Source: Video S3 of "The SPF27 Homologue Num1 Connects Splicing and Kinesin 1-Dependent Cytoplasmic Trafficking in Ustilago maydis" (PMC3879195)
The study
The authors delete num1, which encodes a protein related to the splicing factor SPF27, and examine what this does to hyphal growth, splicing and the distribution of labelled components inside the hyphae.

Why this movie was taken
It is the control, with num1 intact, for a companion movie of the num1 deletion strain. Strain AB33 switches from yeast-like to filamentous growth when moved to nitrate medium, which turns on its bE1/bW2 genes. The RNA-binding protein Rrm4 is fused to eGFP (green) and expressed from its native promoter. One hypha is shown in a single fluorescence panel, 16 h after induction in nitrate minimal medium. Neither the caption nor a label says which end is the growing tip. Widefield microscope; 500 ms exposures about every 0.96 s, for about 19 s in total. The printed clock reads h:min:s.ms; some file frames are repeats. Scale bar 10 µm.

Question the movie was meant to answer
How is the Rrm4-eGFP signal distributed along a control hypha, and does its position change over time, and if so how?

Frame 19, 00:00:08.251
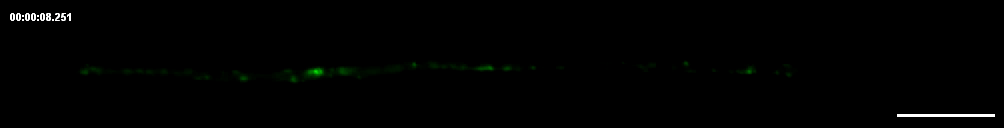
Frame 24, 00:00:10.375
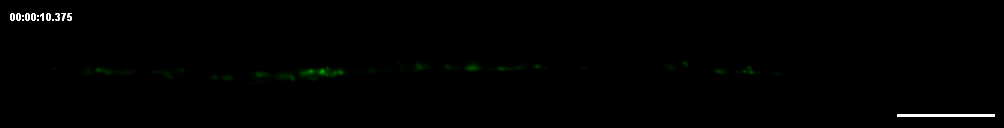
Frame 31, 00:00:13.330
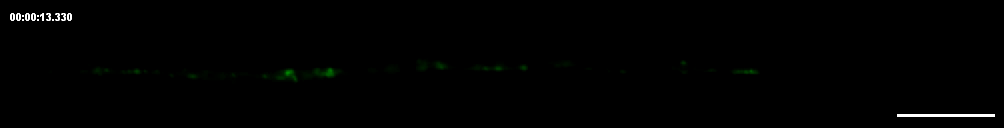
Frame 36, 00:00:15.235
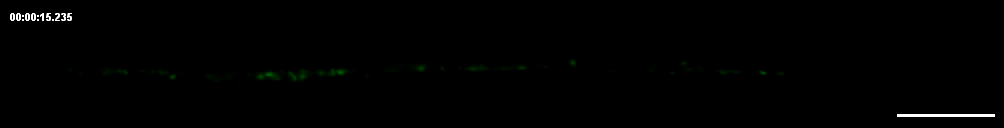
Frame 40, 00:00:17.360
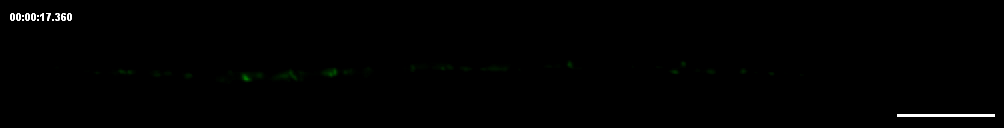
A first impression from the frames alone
An Rrm4 carrier seems to be captured at a new fixed site during the movie. Frames: at 13.3 s only a faint, elongated Rrm4 haze lies here. At 14.4 s it is a distinct spot, which then stays within about 0.2-0.3 µm to 17.4 s and stays prominent while the rest of the hypha fades. It sits roughly half a micrometre to one side of the line of moving spots, the same side as the isolated spot. Knowledge: early endosomes can pause when motors disengage. Inference: this may be the moving-to-fixed transition itself, which would explain how spots like the isolated one arise. Note 7 recorded only that a spot nearly stopped. With num1 intact, this gives the control a visible rate of immobilisation to set against the mostly static companion strain. Confidence is moderate: the match between haze and spot crosses a one-second gap, and a fixed spot coming into focus would look the same.

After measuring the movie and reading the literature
A moving Rrm4 spot stops for three seconds
In one control fungal filament, one faint moving Rrm4 spot slows, sharpens and stays within about 0.3 µm for the last three seconds of the film; this fits an ordinary pause, and the film ends too soon to tell whether the spot was captured.

Rrm4 is an RNA-binding protein that rides on early endosomes in Ustilago filaments. The first reader saw one Rrm4 spot settle in the sparse half of a control filament and read it as capture at a new fixed site. The test that would decide this, seeing whether the spot leaves, cannot be run: the movie ends with it in place.

The spot is real, but it is 1 event in 1 filament. Only 17 of 40 frames are distinct, so the stop rests on four images over 3.0 s. The site is dark for most of 5-12 s, then holds a compact spot that stays bright while the filament bleaches. It stays within 0.31 µm, 0.4-0.5 µm to the side of nearby moving spots. It arrives as a blob moving about 2.4 µm at 0.6-0.9 µm/s, visible in a kymograph of that lane alone, which argues against a fixed object coming into focus. The data are imperfect: dim light is clipped, a compression edge cuts the spot in two of four images, and the preceding haze has two maxima, so two particles are possible.

Stops of this length exceed chance here: 24 newly started runs of at least four samples against 8.5 in shuffled data, or 12 against 4.4 using isolated detections only. About a third may therefore be chance, and chance runs end quickly too. In the sparse half, the other five such runs all ended within four to six samples, one of them dim and on the same upper side. This event is the sixth, cut off. Against a plain pause, no other newly arrived compact spot persisted in that lane at the threshold used. Against capture, the spot shifts slightly towards the axis at the end, and no marker identifies a site.

The source paper does not mention this event. It describes Rrm4 particles as shuttling, but its endosome kymograph legend names pausing organelles as vertical lines, and Table 2 scores only long-range motility. A review states that early endosomes usually pause before dynein rebinds. Later work scores processive, corralled or static signals, and discusses maturation into static late endosomes.

Conclusion: probably an ordinary pause (about 65%), cut off by the end of recording; capture about 12%. Carrier identity, cause and light damage are untested. One cut-off event gives no immobilisation rate to compare with the deletion strain.

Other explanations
1. Capture at a lasting fixed site (first reader): about 0.12. For: same side as the isolated spot, clean approach and stop, still there at the end. Against: 3.0 s is no longer than the other sparse-half stops, which ended (5 of 5); small final shift; no marker of any site. Not excluded.
2. A fixed object coming into focus: about 0.06. For: widefield, clipped black level, haze then sharp spot. Against: the signal moves about 2.4 µm first; the isolated spot dims, peak 42, 33, 32, 26, while this one sharpens. A local focus change is untested because there is no z-stack; clipping could hide defocused light.
3. Two particles, one lost and one arriving between samples, or merging: about 0.12. For: the 13.3 s haze has two maxima (x 557.9, 565.4) and spread 4.4 px, wider than motion blur would give (inference). Against: smooth progression and similar box sums.
4. Compression making a moving spot look fixed: about 0.05. For: cut at column 576. Against: values inside the spot and its peak column change from image to image.
5. Light damage causing the stop: untested, not given a separate probability. Displayed signal falls 72%, exaggerated by clipping; other spots still move at the end.

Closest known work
Nearest opened: PMC3879195 (source), Fig 6B legend: pausing endosomes are vertical kymograph lines. Same strain and carrier class, different marker. Left as new: only a single individual Rrm4 example with its approach visible, which is not a new kind of behaviour.
PMC4148197 (passages read): review; early endosomes usually pause before dynein rebinding, coinciding with kinesin-3 release. No off-axis site.
PMC5415202 (passages read): Did2 and Rrm4 co-localise on shuttling endosomes; Rrm4 scored processive or corralled; Did2 also marks static FM4-64 spots (late endosomes or vacuoles), and a transition from motile early to static late endosomes is discussed. Closest idea to capture; no single moving-to-fixed Rrm4 event in the passages read.
PMC4466420 (passages read): Upa1 signals scored processive, corralled or static at 200 ms exposure, 150 frames.
PMC9249222 (passages read): static Rrm4 in MLLE3 mutants; static signals after benomyl. Differs by genotype or treatment.
PMC10662051 (abstract only): purified dynein/kinesin-3 vesicles show runs, pauses and reversals without regulators.

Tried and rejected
Drift or global refocus: rejected, since the isolated spot stays within 1 px and dims while the new one sharpens. Repeated frames as evidence of staying: discounted, 17 distinct images only. Chance alignment: shuffles explain about a third of the runs, not all. Survival of stops as proof of pausing: weakened, because shuffled runs also end. The diffuse blob near x 600 as a completed pause (2.1-6.2 s, then x 633 to 675): kept only as weak support, because its extent follows codec blocks. Capture-rate comparison of control and deletion: not claimed. S4 has 27 runs of 8 or more samples against 3 in S3, which fits the paper's reduced motility, but brightness, detection and movie length differ. S1 with all detections is crowded: 392 new runs against 179 by chance, so only its isolated detections are used.

